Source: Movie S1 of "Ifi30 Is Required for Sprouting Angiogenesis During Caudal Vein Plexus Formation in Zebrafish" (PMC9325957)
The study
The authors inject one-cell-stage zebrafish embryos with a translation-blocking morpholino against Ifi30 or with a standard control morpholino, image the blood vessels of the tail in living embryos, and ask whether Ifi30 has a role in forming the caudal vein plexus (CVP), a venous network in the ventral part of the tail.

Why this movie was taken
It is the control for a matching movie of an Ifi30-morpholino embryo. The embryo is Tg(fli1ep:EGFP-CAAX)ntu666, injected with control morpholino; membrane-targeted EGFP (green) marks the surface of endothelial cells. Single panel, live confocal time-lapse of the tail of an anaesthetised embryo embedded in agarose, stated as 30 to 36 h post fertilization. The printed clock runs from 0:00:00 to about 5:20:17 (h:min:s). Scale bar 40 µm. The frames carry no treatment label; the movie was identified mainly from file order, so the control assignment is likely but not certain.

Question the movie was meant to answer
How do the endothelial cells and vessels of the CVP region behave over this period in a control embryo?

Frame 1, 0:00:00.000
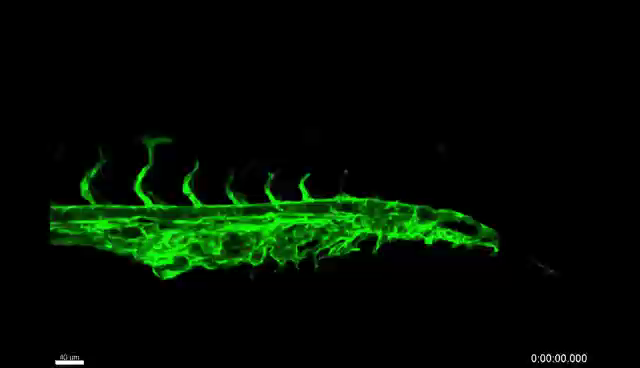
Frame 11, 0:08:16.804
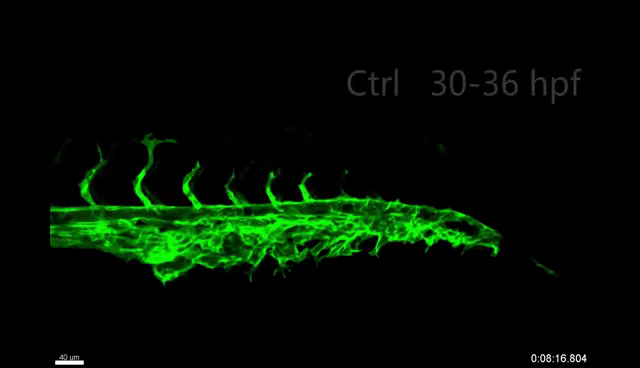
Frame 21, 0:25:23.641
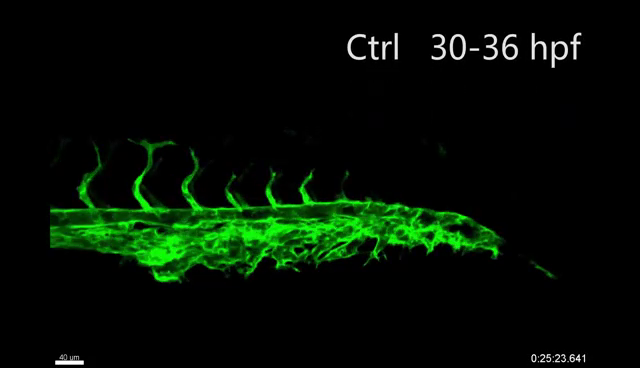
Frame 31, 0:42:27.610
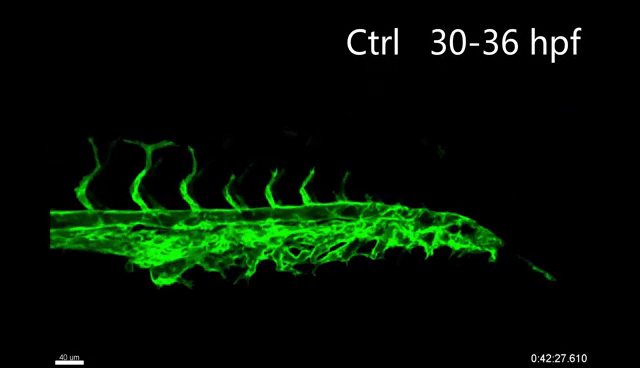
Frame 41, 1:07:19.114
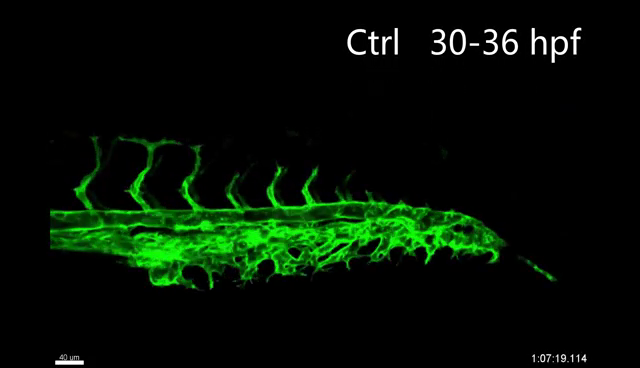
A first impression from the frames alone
A separate EGFP-positive strand lies beyond the vascular tip, and the gap to the plexus closes. Frames: a thin oblique fragment lies past the tail tip from the first frame, separated from the plexus by roughly 45 µm. By 1:07 to 1:16 the gap is much smaller, and by about 4:12 the strand looks continuous with the plexus. The strand brightens and its near end extends toward the plexus, while the tail-tip endothelium also reaches distally. Its far end stays at about the same distance along the tail. The notes do not mention it. Knowledge: vessels can grow by vasculogenic addition of isolated endothelial cells as well as by sprouting, and fli1 enhancer reporters can label some non-endothelial cells. Inference: an endothelial cell or short cord outside the plexus may be recruited from the distal side. Out-of-focus continuity, a non-endothelial fli1-positive cell and tail straightening are alternatives.

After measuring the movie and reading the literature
Detached vessel cord meets the tail's vascular tip
In one filmed zebrafish tail, a short cord of probable vessel cells appears apart from the end of the blood-vessel network and, over about five hours, the visible gap shrinks to a faint bridge, partly because the tail itself moves towards the cord; whether the two truly joined is untested.

Blood vessels can grow by sprouting or by adding cells that differentiated elsewhere. What would decide between these here could not be run: raw z-stacks of the first hour, a second endothelial marker in this embryo, a lumen or junction marker, and lineage tracing.

In 1 of 1 control movie a thin green cord lies beyond the end of the caudal vessels from the first frame. At a moderate threshold the gap is 58 µm at frame 9, 23 µm at frame 48 and 9 µm at frame 82, and the pieces are one object from frame 173. A very low threshold first joins them at 3:22; a high one leaves 11 µm to the end. The final link is a dim bridge, not a shown vessel.

Brightening exaggerates the approach but does not make all of it: late cords dimmed to 12% still reach closer to the plexus than the real early cord. Against a true initial gap, the cord and the tip plexus both brighten about fourfold while intersegmental vessels stay flat, as if the tail tip came into better depth. A continuous vessel gradually brought into view remains a serious rival.

The tail also moves. Posterior aorta features shift about 35 µm distally, by a template match of only moderate quality, while the cord's far end shifts slightly the other way. The vascular tip becomes blunt and the cord bends. Tail extension or straightening therefore probably supplies part of the closure; whether agarose contributes is untested. Recruitment from the distal side is not shown.

Identity rests on one other embryo. In Fig. 4, a 36-hpf control has a detached kdrl-positive strand past the tip with fli1a nuclei at the same place. This favours endothelium. Two other control stills, Figs 2G and 6C', show no clear strand, so a regular feature is not established. At 48 hpf another control has a continuous tapering tip. The text read and the legends do not mention the strand; the Fig. S2 image could not be seen. The one morphant movie has a shorter distal blob that joins at one threshold but not at a higher one.

The nearest paper opened shows tailbud and posterior-somite contribution to posterior endothelium by 26 hpf. What is left as new is a later, visibly separate cord approaching the plexus in one embryo. I rate a separate endothelial cord at about 55% and end-addition as a means of growth at 16%.

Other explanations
1) A continuous vessel throughout, whose linking part was dim or outside the imaged depth and came into view as the tail straightened (about 33%). For: parallel fourfold brightening of strand and tip plexus with flat ISVs, and the 35 µm posterior shift. Against: no bridge at threshold 4 in the first half hour; constant width; separate strand in one still of another embryo. Not excluded.
2) Non-endothelial fli1-positive fin-fold cell or autofluorescence (about 9%). Against: the kdrl-positive, nucleated counterpart in Fig. 4. A macrophage is unlikely: the object stays in place for 5 h.
3) A sprout from the plexus (about 3%): already apart at the start, far end does not advance.
Mechanical contribution, compatible with 1 and with the best reading, so not given its own share: tail extension or straightening, perhaps against the 0.6% agarose. For: aorta +22 px, blunt tip, bending strand. Against it as sole cause: the visible near end moves in about 15-20 px relative to the far end. Agarose resistance itself is untested.

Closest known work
Nearest opened: PMC7719722. Cells of the tailbud and posterior somites uncaged at 14 hpf account for about 65% of wild-type posterior ECs at 26 hpf; in avascular mutants posterior kdrl+ cells coalesce into rudimentary vessels. Same: a posterior endothelial source. Differs: earlier, no cord beyond the tip of an existing plexus, no gap closing at 30-36 hpf. The authors could not exclude posterior lateral plate mesoderm. Left as new: the visible late detached cord and its approach, in one movie.
PMC8539546 (opened by keyword): review; the passage returned concerns struts forming the caudal vein, not this.
Not opened, abstracts only: PMC7518251 and PMC8564058 (CVP phenotypes), PMC8977097 (ISV anastomosis).
From memory, untested: integration of late-forming vascular progenitors into trunk veins; searches 25 and 32 did not return that paper.

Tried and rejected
Threshold artefact: repeated at 4, 20 and 60 and with artificially dimmed late frames; size and joining time depend on threshold, and at 60 the pieces never join. Codec start-up: frames 1-2 degraded, so frame 9 is the baseline. Drift: phase correlation failed on frame 2 and one script failed; template tracking shows non-uniform shift. Global gain change: rejected, ISVs flat; local depth change at the tail tip is not rejected. Fli1-only cell: disfavoured by Fig. 4, in another embryo. Ten literature searches found no description of this cord; titles and abstracts only.

